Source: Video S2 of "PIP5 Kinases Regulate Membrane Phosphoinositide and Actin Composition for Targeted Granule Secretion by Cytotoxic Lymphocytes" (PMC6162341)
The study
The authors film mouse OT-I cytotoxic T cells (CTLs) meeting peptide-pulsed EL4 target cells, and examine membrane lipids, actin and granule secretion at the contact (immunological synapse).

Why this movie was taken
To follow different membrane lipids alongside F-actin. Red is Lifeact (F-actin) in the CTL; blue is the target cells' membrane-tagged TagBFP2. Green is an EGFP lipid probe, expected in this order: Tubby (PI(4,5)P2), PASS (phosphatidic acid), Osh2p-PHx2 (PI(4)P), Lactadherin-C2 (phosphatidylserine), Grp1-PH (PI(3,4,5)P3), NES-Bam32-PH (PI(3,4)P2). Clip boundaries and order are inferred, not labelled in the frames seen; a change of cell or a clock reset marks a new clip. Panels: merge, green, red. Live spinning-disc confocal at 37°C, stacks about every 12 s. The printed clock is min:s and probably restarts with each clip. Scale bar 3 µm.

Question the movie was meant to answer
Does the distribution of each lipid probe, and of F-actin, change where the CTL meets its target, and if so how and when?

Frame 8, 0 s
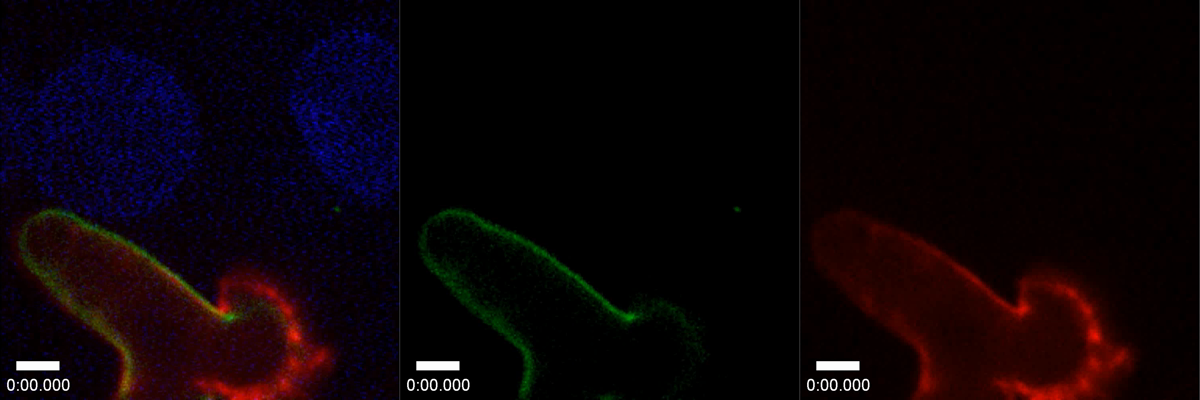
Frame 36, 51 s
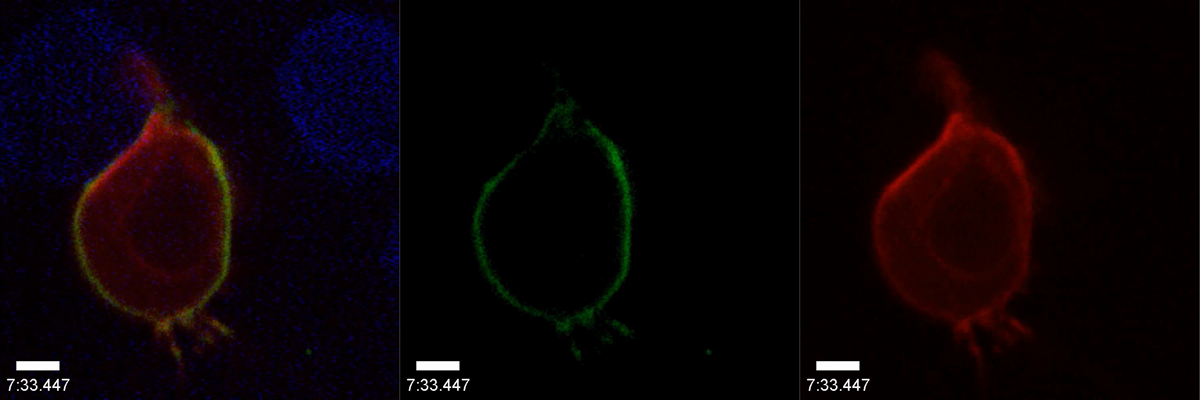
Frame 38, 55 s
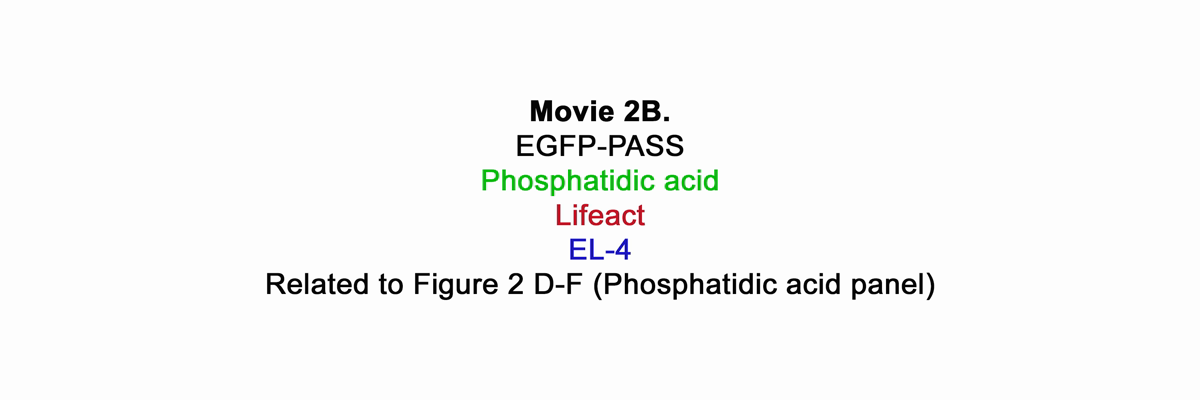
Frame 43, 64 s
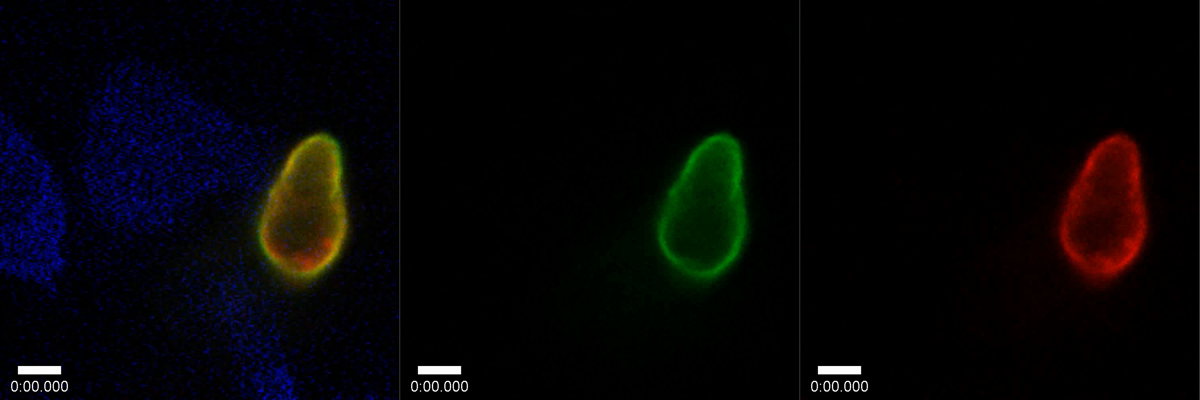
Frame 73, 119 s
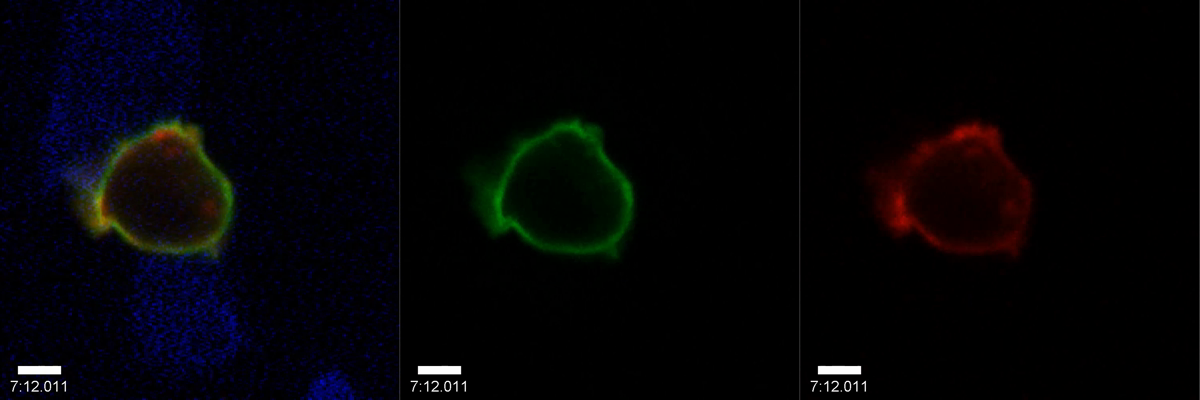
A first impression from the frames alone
Cortical actin returns to the synapse before PI(4,5)P2 is detectable. Seen: a Lifeact line reappears across the contact from about 5:46 and is present at 6:40, when Tubby there is no more than faint traces. At 7:33 Lifeact on that side exceeds the free cortex while Tubby is patchy. Inference: regrowth may be started by formins, or by Arp2/3 activated through other routes, with PI(4,5)P2 restored afterwards. Probe levels below detection and a changed focal plane are alternatives. This order is the less expected half of the cycle, since PI(4,5)P2 is usually placed upstream of the cortex.

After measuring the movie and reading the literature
Actin seems to return before its membrane lipid
In one filmed killer T cell, the actin layer at the contact closes its gap about one or two images (roughly 27-53 seconds) before the lipid PI(4,5)P2 does, but the lipid channel is cut to black at its dim end, only one slice is shown, and the authors' average of 19 conjugates shows no such delay.

A cytotoxic T cell clears cortical actin and PI(4,5)P2 from the contact with its target and later restores both. The first reader saw Lifeact return from about 5:46 while the PI(4,5)P2 probe Tubby was still missing.

The tests that would settle this cannot be run here. There is one cell with both probes (1 of 1), one slice, no membrane marker and no unclipped data.

The pixels largely agree with the reader. At the weakest point Lifeact is barely above cytosol at 4:27-5:20, reaches free-cortex level at 5:46-6:13 and about twice it at 7:33; Tubby there is zero to 6:13 and 14% of free cortex at 7:33. A thin Tubby line does span most of the contact at 6:40, so it is faint, not undetectable.

The display is unequal: 91% of green pixels are zero, while red keeps its cytosol. I first took this as the main cause. A fairer test went against me. When the red threshold is set to give the same gap as green at peak depletion, red still closes about one or two images earlier at four of five green levels. At the two intermediate levels the lead is clear only late, and at the highest it reverses. Path jitter left it in 60 of 60 draws at the level tested, and normalising to free cortex did not remove it. Green is also lower at similar red on return than on clearing. Clipping still hides when Tubby starts to return.

My best reading is geometric, at about 0.45 and untested: the contact narrows from 174 to 89 pixels as actin-rich flanks close in, and flank actin near the slice may fill the centre first. The thin, even red band at 7:33 speaks against this. A real short lead in this cell is possible at about 0.3. The formin or Arp2/3 cause has no evidence here.

The source paper calls recovery in this example simultaneous. Its figure has no panel between 4:40 and 8:27, so it does not plot the interval in question. Its averages, 466 +/- 41 s and 466 +/- 42 s in 19 conjugates, speak against a general lag, although they score return to the starting level rather than onset. PIP5K and Kras+8 averages show no actin lead either; Figures 3 and 6 show each recovered in the same panel as actin.

Earlier work reports actin return and joint PI(4,5)P2 loss without this order, and I found no print report of actin first. What remains is a short apparent lead in one cell. Raw stacks from many cells, scored for onset in both channels, would decide it.

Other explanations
1) A real short actin lead in this cell (about 0.3). For: a check, including jitter; green at matched red is lower on return (5.3 at red 65, 7:07) than on clearing (19.2 at red 68, 4:00). Against: one slice of one cell; authors' means 466 +/- 41 s vs 466 +/- 42 s, n=19.
2) Display clipping as the main cause (about 0.2). For: zeros in 91% of green pixels; Tubby below the black level cannot be seen, so the onset of its return is unknown; at green <10 and <15 the early lead fades. Against: a fixed clip by itself should not make the return differ from the clearing, and matched thresholds keep the lead.
3) Formins or Arp2/3 activated by other routes (0.03 or less, within rival 1): untested; nothing in the movie marks a nucleator.
4) Bleaching or loss of green (about 0.05): free-side green is 63-79 from 4:27 to 7:07 and 50 at 7:33, and normalising to it leaves the lead.

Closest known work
Nearest: PMC6162341 (source; opened): same probes, cell type and movie; reports simultaneous recovery and gives means. What is left as new is only the short apparent lead in one cell. PMC4448150 (Ritter 2015; passages opened): actin returns after secretion and low PIP2 accompanies low actin; no order of return in the passages read. PMC6470250 (review, same group; passages opened): both are restored after granule delivery; in cilia actin follows PI(4,5)P2. PMC5559056 (actin recovery ends secretion): could not be opened, known by title only. PMC10399989 (Nir2/3 in phagocytosis): abstract only.

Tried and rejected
Rejected: clipping as sole cause (a check went against it). My earlier red threshold of 100, which seemed to abolish the lead, was not matched to green <5: it gave peak gaps of 57-62 px against 39-49 for green. Automatic contours confused the tail above the cell with the contact, so hand paths were used and then jittered. Frame 15 was off its path and is discarded. Whole-contact means are dominated by the bright rims; the red-green scatter overlaps broadly, with low green in frames 30 and 35. Not done: registering Figure 2A to movie frames; measuring the PIP5K and Kras+8 clips.

